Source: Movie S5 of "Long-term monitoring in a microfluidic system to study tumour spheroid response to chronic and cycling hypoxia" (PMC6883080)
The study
The authors grow MCF-7 human breast tumour cells into spheroids inside alginate core-shell hydrogel beads containing collagen I and Matrigel, trap them in a microfluidic chip with controlled oxygen, and film them under different oxygen profiles, with or without an anticancer drug.

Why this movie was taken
It shows one representative spheroid kept at constant 20% oxygen (in vitro normoxia, 5% CO2, 37 °C) while perfused with 10 µM doxorubicin for 72 h; other spheroids were treated at 0% or cycling oxygen. Red is the drug's own fluorescence, which is quenched when it intercalates DNA; there is no separate cell label. Each frame is a single two-photon slice about 50 µm deep in the spheroid. Single panel: oxygen level (20, in %) at top right, clock (h:min:s) at bottom right, running from 00:10:47 to 71:58:54. Spheroids were imaged about every 30-40 min, less regularly in the first ~24 h. No scale bar is visible in the frames supplied.

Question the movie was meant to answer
How is doxorubicin fluorescence distributed in the spheroid over the treatment, and what do the spheroid and its cells do meanwhile?

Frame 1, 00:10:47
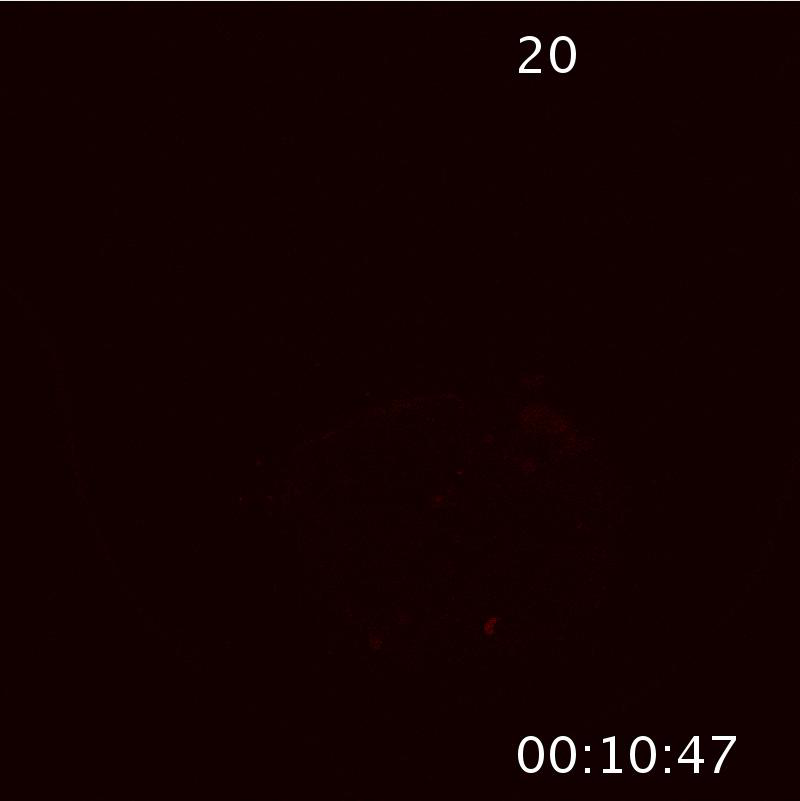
An MCF-7 spheroid is a compact ball of human breast carcinoma cells, held together mainly by E-cadherin junctions and here enclosed in a collagen- and Matrigel-containing core inside an alginate shell. With no blood vessels, its cells depend on diffusion: oxygen, nutrients and drug enter from the surface, so in spheroids generally the outer cells are best supplied and divide most. Doxorubicin must cross the gel, pass between and into cells, and reach the nucleus, where it intercalates DNA and traps topoisomerase II on broken strands. As a weak base, it can also accumulate in acidic lysosomes. The experiment asks where the drug builds up over three days in 20% oxygen, and whether the cells survive it.

At about 11 minutes, doxorubicin has not detectably reached the spheroid: the space around it is as dark as the region outside the trap. The spheroid's body is nevertheless a trace brighter, with a thin stretch of brighter surface, a patch at one margin and a few scattered spots. Because these show before any drug is visible around them, they are most likely autofluorescence, strongest in damaged cells or debris, though a little early drug uptake cannot be excluded. The faint curve surrounding the spheroid is probably the wall of the chip's trap.

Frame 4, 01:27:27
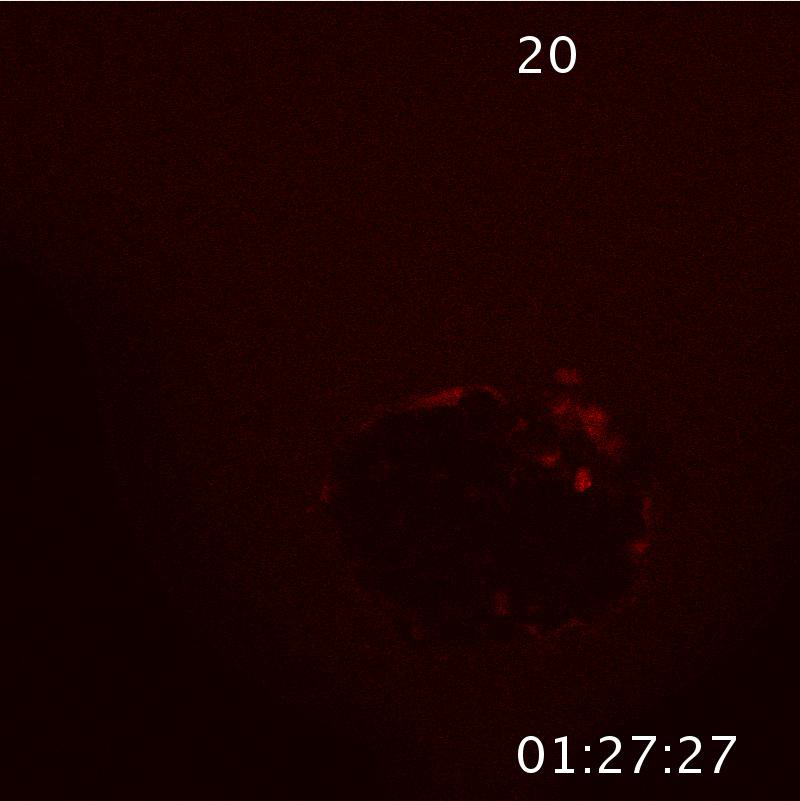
Doxorubicin has now reached the spheroid, and its outer margin is loading while the interior stays dark. The surrounding gel brightened only faintly by about 62 minutes, then strongly by 87. Such a small molecule should cross hydrogel within minutes to tens of minutes, so the delay probably lies largely in delivery through the chip.

The spheroid is now a dark silhouette in drug-filled gel, with a discontinuous bright rim. Tight packing and uptake by outer cells probably slow inward transport, but quenching of DNA-bound drug could hide some entry, and the interior is already slightly brighter than before the drug arrived. The marginal patch has become brilliant, cell-sized bodies among dark, rounded cells. This large gain with drug arrival means doxorubicin now adds to the faint signal they had before, and damaged cells or debris with leaky membranes remain the likeliest source. It is too early to attribute that damage to the drug.

Drug fills the trap around the spheroid as far as its wall, and no separate edge of the alginate bead shows, so gel and surrounding medium cannot be told apart.

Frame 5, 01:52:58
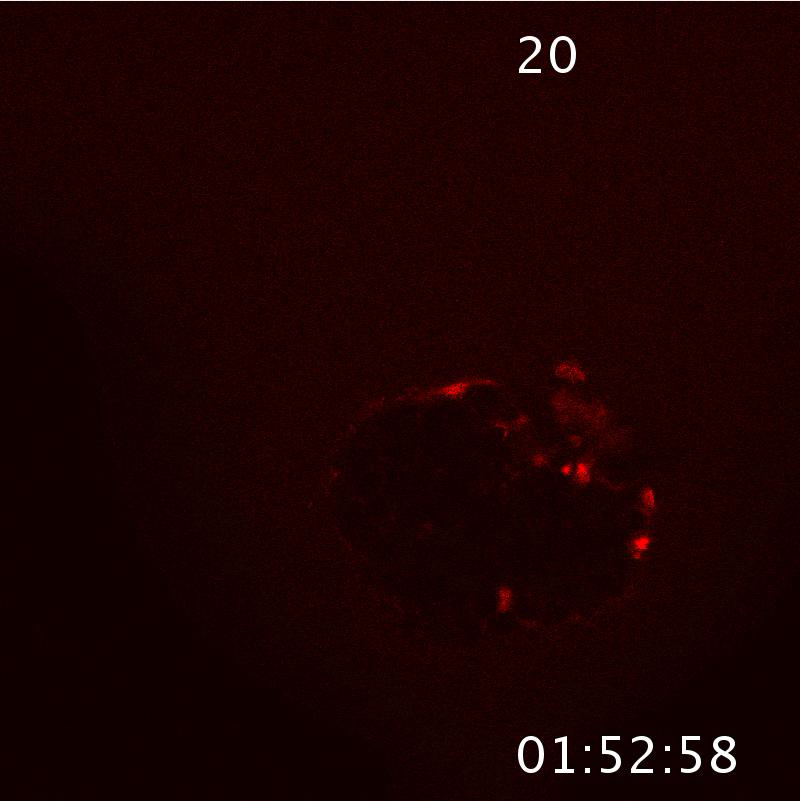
Individual bodies at the spheroid surface keep accumulating doxorubicin, while most of the interior remains dark. Two sites along one flank and a compact body near the opposite margin brighten in nearly the same positions as 25 minutes earlier, so this looks like continued loading rather than new material drifting in. Their neighbours face the same drug-filled gel yet stay dark, so supply alone cannot explain the difference. Leaky dying cells probably admit more drug, although lysosomal trapping in living cells could also produce bright spots; either way, enough drug must escape DNA quenching to be visible.

The irregular marginal patch does not brighten uniformly: its inner bodies intensify, whereas part of its outer cluster becomes dimmer and more diffuse. Loose material may be shifting or breaking up, but a small change in focal depth could look the same. The spheroid's outline and size are essentially unchanged, so there is no visible sign yet of drug-induced shrinkage or disintegration.

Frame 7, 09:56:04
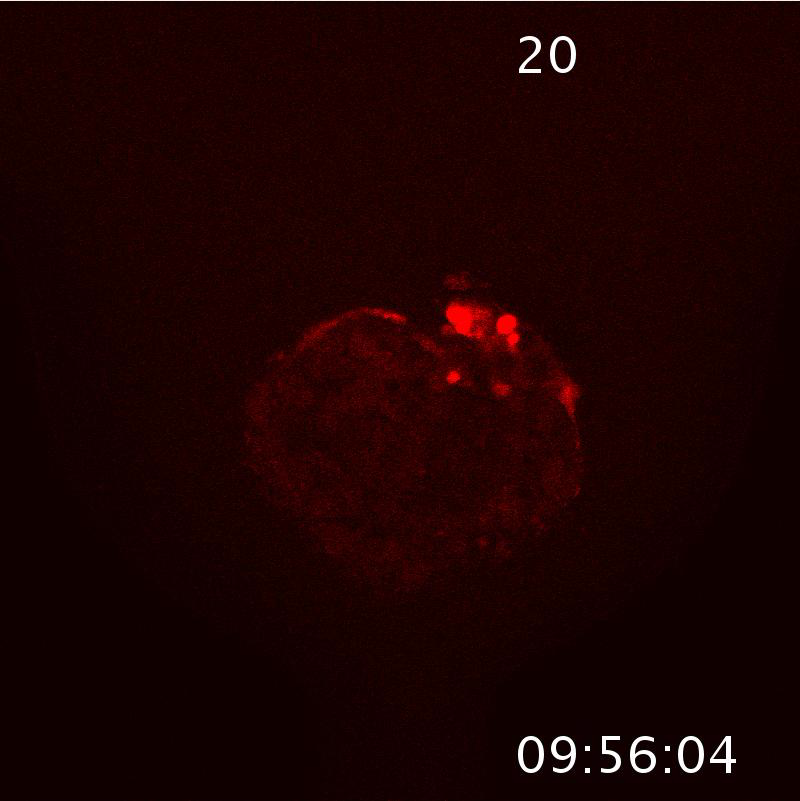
Doxorubicin has now loaded the spheroid's interior. At 1 h 53 min the cells were darker than the gel; by 9 h 21 min, after a gap without images, the tissue is roughly twice as bright as its surroundings, and it stays so at 9 h 56 min. The gel has not brightened, so this reversal reflects real accumulation in the tissue rather than higher detection gain. Cells are probably concentrating the drug beyond what DNA quenching hides, in nuclei, cytoplasm, membranes or lysosomes, though this slice cannot resolve which. The signal is patchy and weaker toward the deep middle, consistent with slow inward passage through packed cells, although light from the middle also crosses more tissue.

The marginal cluster now holds brilliant, rounded bodies, probably dying cells or debris binding much drug, although they cannot be matched individually across the long gap. One compact body on the flank becomes spread along the surface within the last 35 minutes; it may be breaking open, or focus may have shifted. The spheroid remains intact and similar in width, so any lethal damage has not yet dismantled it.

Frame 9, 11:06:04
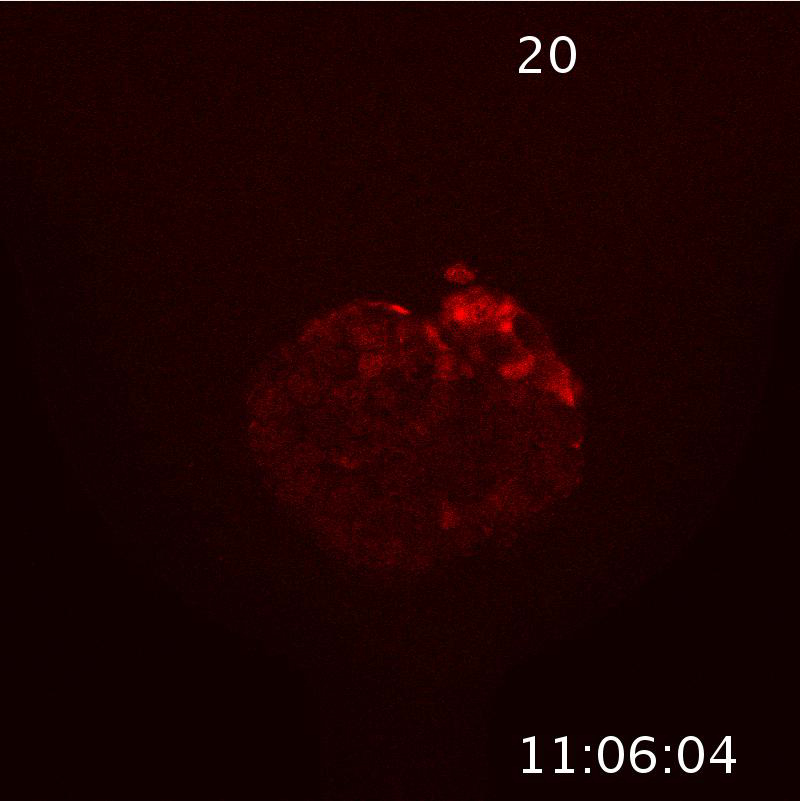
Doxorubicin loading is becoming uneven from cell to cell. By 11 h 06 min, cell-sized patches stand out in the spheroid's body, especially on the side facing the marginal cluster, while the deep middle stays dimmer. Penetration alone would give a smooth gradient, so cells probably also differ in membrane integrity, lysosomal trapping, efflux or saturation of DNA sites; this slice cannot separate these.

Near the cluster, one bean-shaped cell and the flank beside it brighten progressively over the 70 minutes, and the signal becomes broad rather than point-like. These cells may be losing membrane integrity, yet a dark, rounded cell or cavity persists between them. The cluster's brilliant, smooth bodies fade into a dimmer, grainy mass, mostly within the first 35 minutes. They may be breaking up, but since texture changes throughout the spheroid, a small focal shift is just as likely. The spheroid keeps its width and cohesion, so drug accumulation still runs ahead of any visible collapse.

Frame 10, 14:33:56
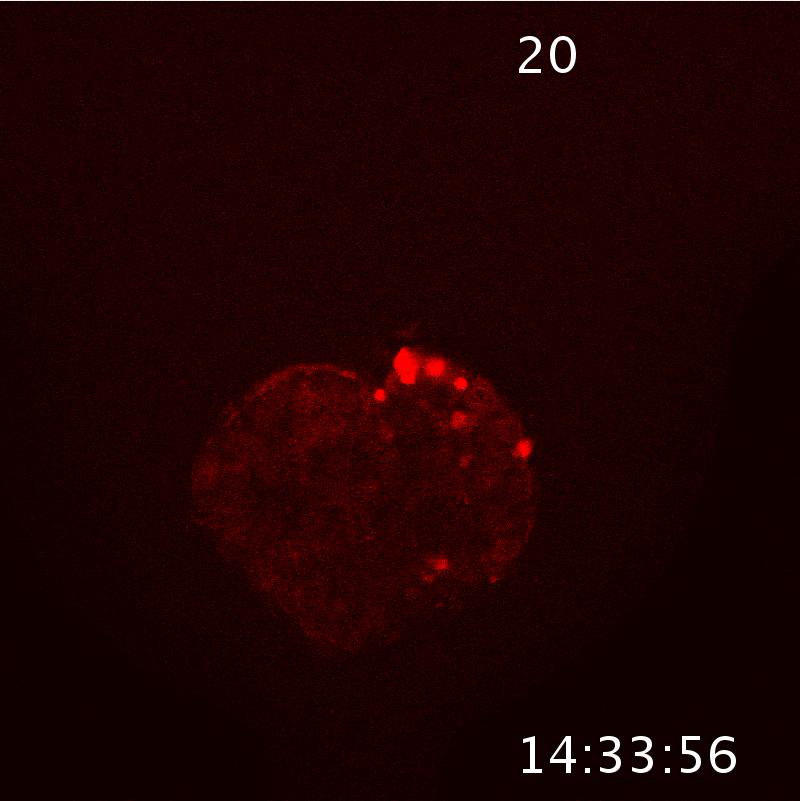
Doxorubicin is still concentrated in a few compact bodies on the side of the marginal cluster, while the rest of the spheroid holds a weak, fairly even signal, though still more than twice that of the gel. The cluster, grainy at 11 h 06 min, again contains brilliant, smooth, rounded bodies like those at 9 h 56 min, so its earlier fading was more likely a focal shift than break-up.

The broadly bright flank and bean-shaped cell are replaced by dim tissue with small, intense spots. Dying cells may have condensed into drug-rich apoptotic remnants, but a different slice would look the same. That is hard to exclude: the spheroid and trap wall have both shifted, so the field moved, and the outline is now longer, with a sharper notch beside the cluster. I would not read this as growth or splitting. The faint edge stays mostly continuous and the mass cohesive, so most cells remain attached after 14.5 h, though attachment does not prove viability.

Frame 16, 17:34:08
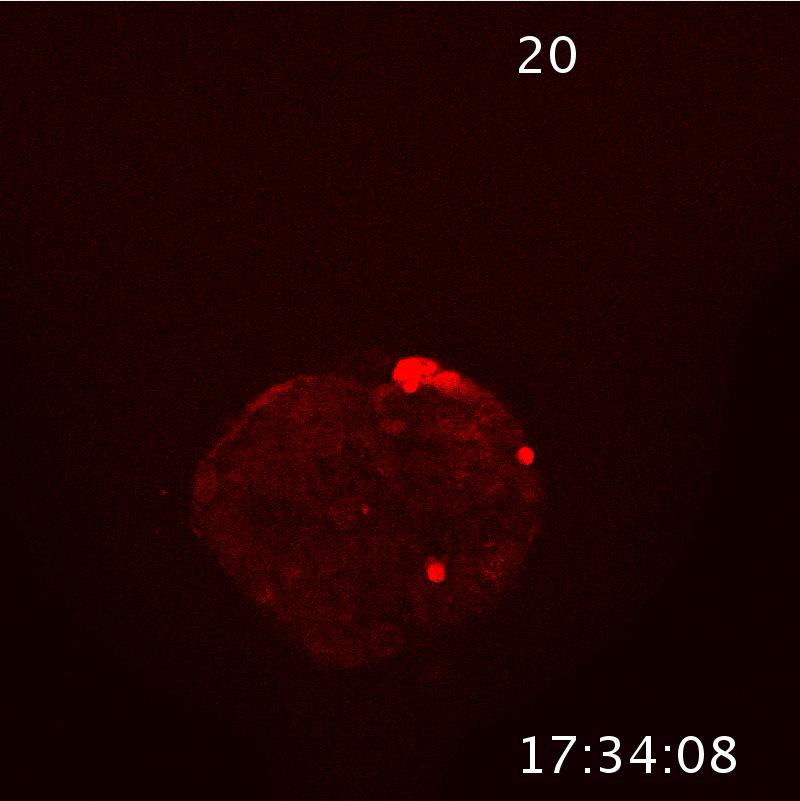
Doxorubicin keeps concentrating in a few persistent bodies, while most of the spheroid holds its weak, patchy signal with little net gain. Drug entry and loss in the bulk may be nearing balance, although DNA quenching could hide further nuclear uptake.

The body on the flank opposite the cluster starts as a dim, irregular group, brightens mostly within the first hour or so, and is compact and round by 17 h 34 min. This could be a dying cell condensing as it binds more drug, or a body coming fully into the slice. Several small spots near the cluster fade over the same period, so they are unlikely to be stable remnants held in one plane. A faint speck appears in the deep middle at about 16 h and persists.

The notch becomes shallower and the outline rounder. Adhesive cells can smooth a spheroid this way, but tissue also becomes visible outside the condensed body, so a gradual change of slice is at least as likely. The spheroid remains cohesive, without visible shedding.

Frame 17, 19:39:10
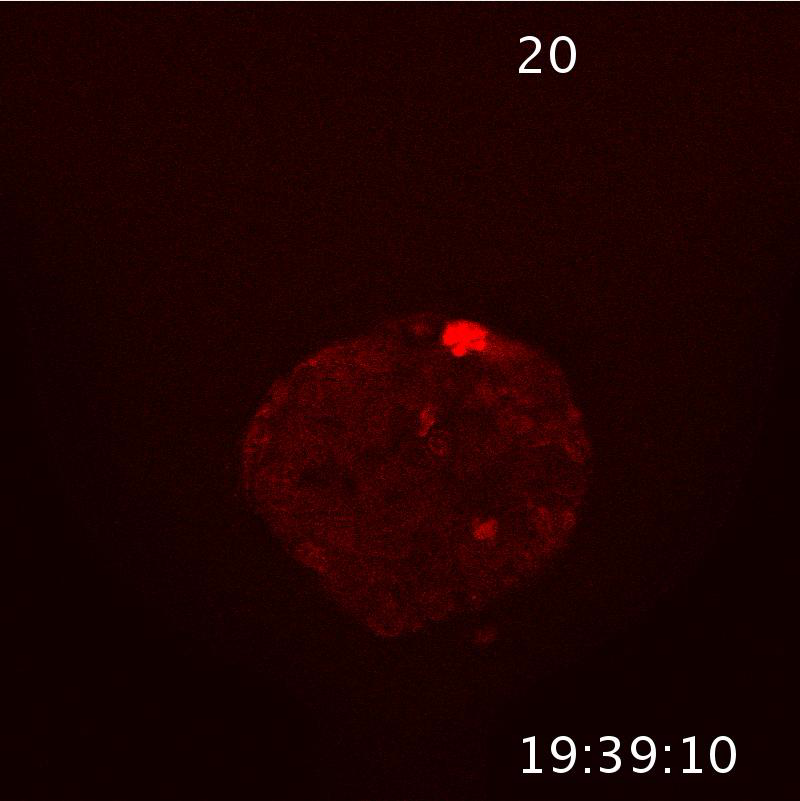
Doxorubicin still fills the spheroid weakly, but it now outlines some individual cells, particularly near the margin and in one ring-shaped profile in the deep middle. The rings are probably nuclei, with a bright rim and a dimmer, partly quenched centre, since other work finds doxorubicin fluorescence mainly in the nuclei of drug-sensitive MCF-7 cells despite quenching (PMC3645747, PMC1968747). A vacuole, or drug in cytoplasm around a dark nucleus, could give the same ring.

The strongest accumulations diminish. The round body on the flank nearest the cluster is no longer bright, the one on the opposite side becomes dimmer and irregular, and the cluster loses its side lobe. Dying cells may be fragmenting and releasing drug, but the spheroid and trap wall have moved together, and the deep speck has been replaced by other bodies, so a changed slice is more likely.

The notch has disappeared while the width stays the same, so I see no growth or shrinkage. One faint body lies just outside the spheroid, but a dim trace was already there, so it is not evidence of new shedding.

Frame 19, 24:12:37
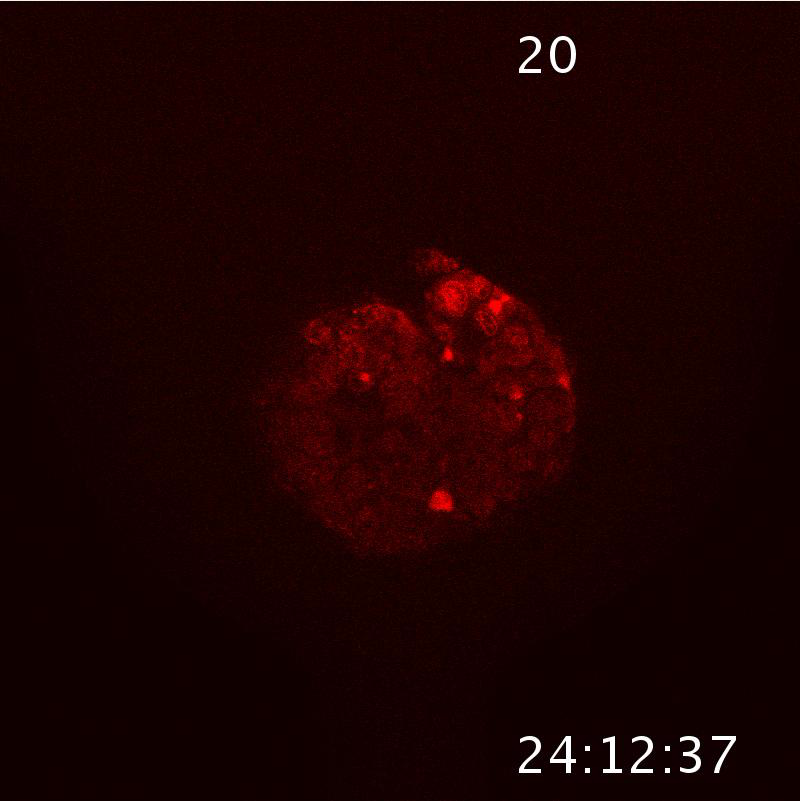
Doxorubicin now marks individual cells more distinctly, and the differences between neighbours are larger. From 22 h 05 min to 24 h 13 min the main bright bodies keep the same arrangement as the field drifts, so they can be followed. The round body opposite the notch brightens clearly, a lobed cell beside the notch stays bright, and a flank body fades.

Around the notch, several cells sharpen into rings, one oval with bright inner detail. Nuclei with drug along the rim and on coarse chromatin would explain both the rings and the inner detail. Vacuoles remain possible, as does a cell engulfed by another, which MCF-7 cells do mainly when deprived of matrix (PMC12524069). Some of the sharpening may be focal. The brightening body is probably a dying, drug-rich cell.

The notch's return, with the compact cluster's loss by 22 h, makes its earlier disappearance more likely a slice effect than tissue smoothing. The slightly narrower profile therefore need not mean shrinkage. A small group projects at the notch's lip, but most cells remain cohesive after a day of drug.

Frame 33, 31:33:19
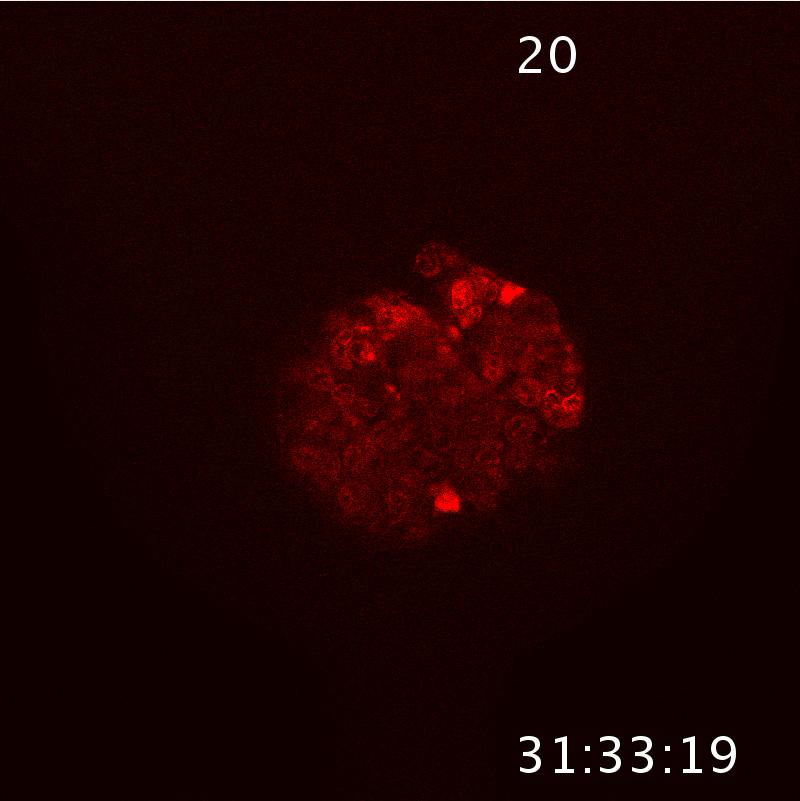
Doxorubicin is becoming visible inside many more cells, no longer mainly in those around the notch. From about 26-28 h, ring-shaped profiles appear through the middle and far side of the spheroid, and by 31 h 33 min they fill much of the section. Tissue-wide signal rises by about a fifth while the gel's falls, so cells are still loading drug. The round body opposite the notch and the angular cell on the flank stay bright and in place, so a gross change of slice is unlikely to explain all of this.

Many rings contain bright strands or spots, which strengthens the case that they are nuclei with drug at the rim and along altered chromatin, perhaps as DNA sites saturate; vacuolated cytoplasm remains possible.

The oval cell narrows beside a dark cavity and is gone by about 30 h, while brilliant rings appear at the nearby flank. Either could be cell death or movement through the slice. The two persistent bodies are probably dead, drug-saturated cells held in place. The spheroid stays cohesive and nearly unchanged in width.

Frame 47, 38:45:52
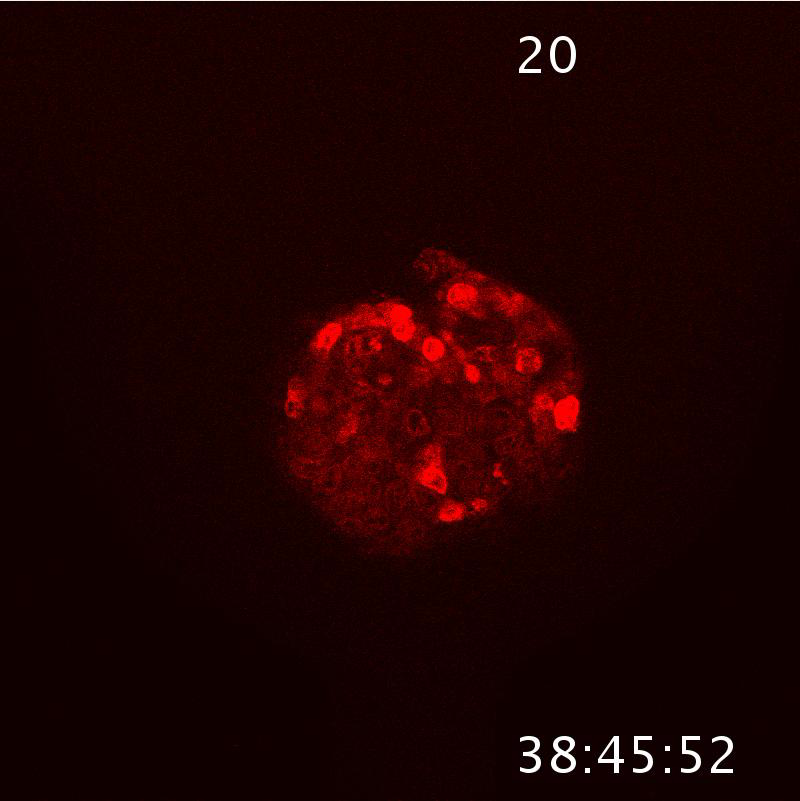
Individual cells are now going from weakly marked to doxorubicin-filled within hours, probably as they die. At the flank, two neighbouring nuclei with bright inner strands intensify by 32 h 35 min, and the outer one becomes solid by 34 h while the inner one keeps its strands. Beside the notch, a ring shrinks and fills between 36 h and 38 h 46 min. This sequence would fit drug-loaded nuclei whose chromatin condenses as DNA sites saturate and membranes fail, though no viability or nuclear marker confirms it.

The slice also shifts, most clearly at 36 h, when the inner flank nucleus vanishes, the notch ring and a dark cavity appear and the angular flank body dims, all within half an hour. In the lower middle, a bright body is angular from 36 h, looks like a stranded ring at 37 h 44 min and is angular again at the next image, so ring and solid forms can also be different levels of one cell.

By the end, bright bodies are numerous around the notch and nearby margin, whereas much of the tissue opposite stays dim and its rings blur. The gel is no brighter, arguing against higher gain. The spheroid stays cohesive, with a slightly larger section that need not mean growth.

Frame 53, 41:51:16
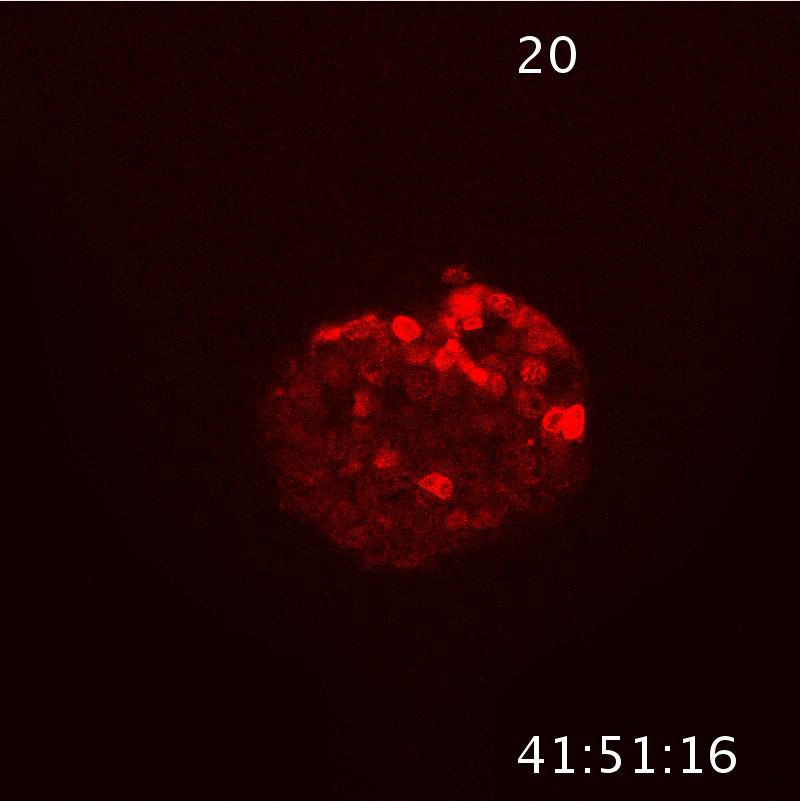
Doxorubicin keeps filling cells one by one around the notch. At the flank, the inner neighbour of the brilliant body goes from a diffuse patch to a bright ring with internal structure, clearest from about 40 h 50 min. Its saturated neighbour stays bright throughout, so a change of slice alone is less likely; the ring is probably a damaged cell loading drug, with its darker centre still quenched or excluding it.

Along the notch's inner edge, separate bodies become a nearly continuous chain beside a persistent dark cavity, mostly by 39 h 17 min. Dying cells may be packing together there, or a tilted row may be entering the slice. The lip group dwindles to a small clump that looks detached by the end, possible shedding but unproven in one plane.

The angular cell in the lower middle stays put, consistent with a dead, retained cell, whereas the lower-margin body fades. Faint rings reappear across the opposite tissue, so their earlier blurring was probably focal. The slightly wider section need not mean growth.

